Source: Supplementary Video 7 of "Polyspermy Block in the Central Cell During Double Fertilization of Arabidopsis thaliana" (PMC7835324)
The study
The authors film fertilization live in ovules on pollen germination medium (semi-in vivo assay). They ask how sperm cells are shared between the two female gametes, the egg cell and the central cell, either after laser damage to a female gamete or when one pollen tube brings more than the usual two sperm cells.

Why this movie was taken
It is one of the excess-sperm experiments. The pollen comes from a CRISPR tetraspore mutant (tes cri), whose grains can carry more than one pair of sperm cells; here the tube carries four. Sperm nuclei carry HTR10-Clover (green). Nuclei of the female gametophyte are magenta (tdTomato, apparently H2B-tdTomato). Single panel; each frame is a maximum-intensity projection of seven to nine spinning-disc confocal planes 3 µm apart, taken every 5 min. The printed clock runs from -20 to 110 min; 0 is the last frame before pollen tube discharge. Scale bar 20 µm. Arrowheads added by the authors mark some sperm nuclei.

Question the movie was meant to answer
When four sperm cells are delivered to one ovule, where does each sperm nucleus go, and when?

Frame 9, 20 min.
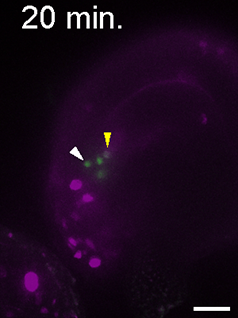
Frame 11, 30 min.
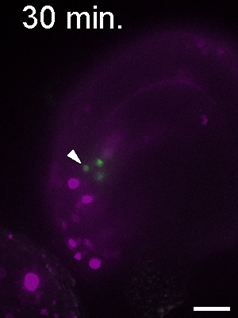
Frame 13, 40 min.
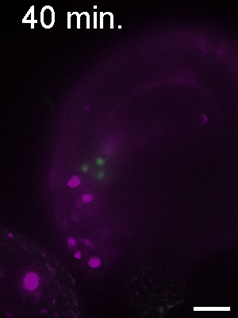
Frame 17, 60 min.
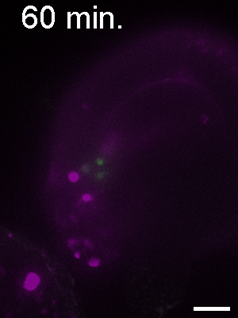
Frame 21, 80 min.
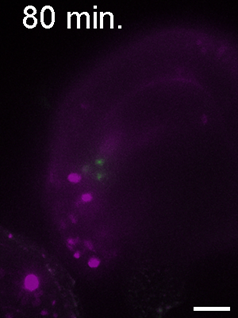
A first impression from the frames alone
Two of the four sperm stay as a parked, condensed pair for about 90 minutes beside gametes that apparently took one sperm each. The frames show two of the four Clover foci staying about 7-8 µm apart, with no net travel beyond ovule drift and no approach to a tdTomato nucleus, to 110 min. The other two become diffuse. Inference: each gamete accepted one sperm, and the surplus pair never fused, so it lacked both actin-based transport and chromatin loosening. That would put a block to polyspermy on both gametes within the few minutes after discharge, even though unfused sperm remained next to them. It is also possible that the surplus sperm fused but their nuclei stayed arrested. The companion ovule apparently shared its sperm differently, so which outcome occurs may depend on position or timing.

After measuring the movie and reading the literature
Two surplus sperm stay unused beside fertilized gametes
In one filmed ovule that received four sperm, one sperm nucleus went toward the egg nucleus and one to the central cell nucleus, while the other two sat still between them for at least 90 minutes, as the source paper itself reports.

Arabidopsis pollen normally brings two sperm, one for the egg cell and one for the central cell. Here a tetraspore tube delivered four, and two never went anywhere. That is real, in this one ovule, and it is the result the movie was published to show. Whether those two fused cannot be tested: there is no membrane label, and the paper also reads fusion from nuclear movement.

What is seen. After discharge, one nucleus merges into the haze of the central cell nucleus by 30-35 min. A second travels about 3 µm toward the outlined egg nucleus and widens from 2.7 to about 4 µm. The other two keep a separation of 7.4 ± 0.2 µm from 20 to 110 min, each moving under 1 µm after drift correction; the same measurement detects the egg-bound one.

What went against the description. Only the upper parked nucleus is compact (2.3-3.3 µm). The lower is broad and dim at first (5.5-6.0 µm), narrows to about 3 µm, then broadens again. Poor focus is likely but cannot be checked in projections.

The best reading is two surplus, unfused sperm, about 80% likely for the upper and 70% for the lower. In Video 8 the accepted sperm widen, and the third stays compact until it leaves. Two cautions lower my confidence. In Video 6, a nucleus that the authors say entered an irradiated central cell stays compact for two hours, although it roams. And Video 8's third sperm waited, then entered the central cell. Neither compactness nor waiting proves refusal.

The outcome did not repeat in the single other four-sperm film, where none of four stayed parked. One parked sperm appears in Video 4, with an irradiated egg, and none in the control.

A block on both gametes within minutes does not follow. In the paper the egg never took two sperm in 18 ovules, but the central cell did in 6 of 14 four-sperm and 4 of 4 six-sperm ovules, and 4 of 10 additional sperm entered 20-60 min after the first. Position, timing or sperm quality could equally leave two unused; the authors discuss position and timing.

Figure 3A is this ovule, with asterisks on these two nuclei as unfertilized sperm, an outcome counted in 7 of 14 ovules. Supplement captions add a parked sperm at 6 h; those images could not be opened. What remains new is a pair of traces. The video captions also appear to swap the arrow colours, which changes nothing.

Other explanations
1. Unused because of position, timing or competence, not because of a block (about 40% as at least a contributing cause; not exclusive of the main reading). For: L is 12 µm from U at 5 min; tes sperm may have raised ploidy; authors raise position and timing. Against: tes tubes with two sperm gave normal double fertilization in 35 of 41; U began in the tight cluster with W and Y.
2. Fused, but nucleus arrested (about 12% for U, 20% for L). For: no membrane label; L is as broad as W; Video 6 shows that a nucleus said to be inside the central cell can stay compact for 2 h. Against: that one roams several µm and its target nucleus was irradiated; U and L stay within 1 µm.
3. L's width is a focus or projection effect (about 60% for its width, under 10% for its lateral fixity). For: it sharpens and blurs again. Not testable on projections.
4. Later fusion after 110 min (cannot tell, perhaps 10%). For: additional sperm entered up to 55-60 min after the first. Against: S6B caption reports an unfertilized sperm 6 h after the fourth frame.

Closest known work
PMC7835324 (source, opened) is the nearest: same movie, same two foci, same reading, with counts. Left as new: only the numerical traces of separation and width, and that L is broad; no new biology.
PMC9953686 (opened, passages): dmp8 dmp9 sperm arrested at the boundary of the female gametes 14-15 h after pollination, and condensed HTR10-mRFP signals arrested when GCS1/HAP2 is secreted from the egg. Same parked look; the cause is failed fusion, not excess sperm.
PMC7616914 (opened, passages): review citing Scott et al. 2008 for a weaker or absent block in the central cell, and rice work where extra fusion is prevented 10 min after the first; no parked pair filmed.
PMC7004562, PMC5647324 (not opened, search listing only): egg polyspermy traced through offspring.
Scott et al. 2008 was not found in the open collection and is known here only as cited.

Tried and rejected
Duplicate frames: none. Drift: parked foci move under 1 µm while W moves 3 µm. Bleaching or focus loss: parked Clover falls more than magenta totals, so amplitude alone is not used as evidence. 'Both equally condensed' rejected for L. 'Compact means unfused' rejected as a general test by Video 6. 'Parked means permanently refused' rejected by Video 8's late third sperm. Late fits to Y in the main movie hit the bound, and Video 6's Y fits at 20-35 min locked onto the wrong feature or the arrow edge; both discarded. Videos 1 and 2 (irradiation only) not opened.

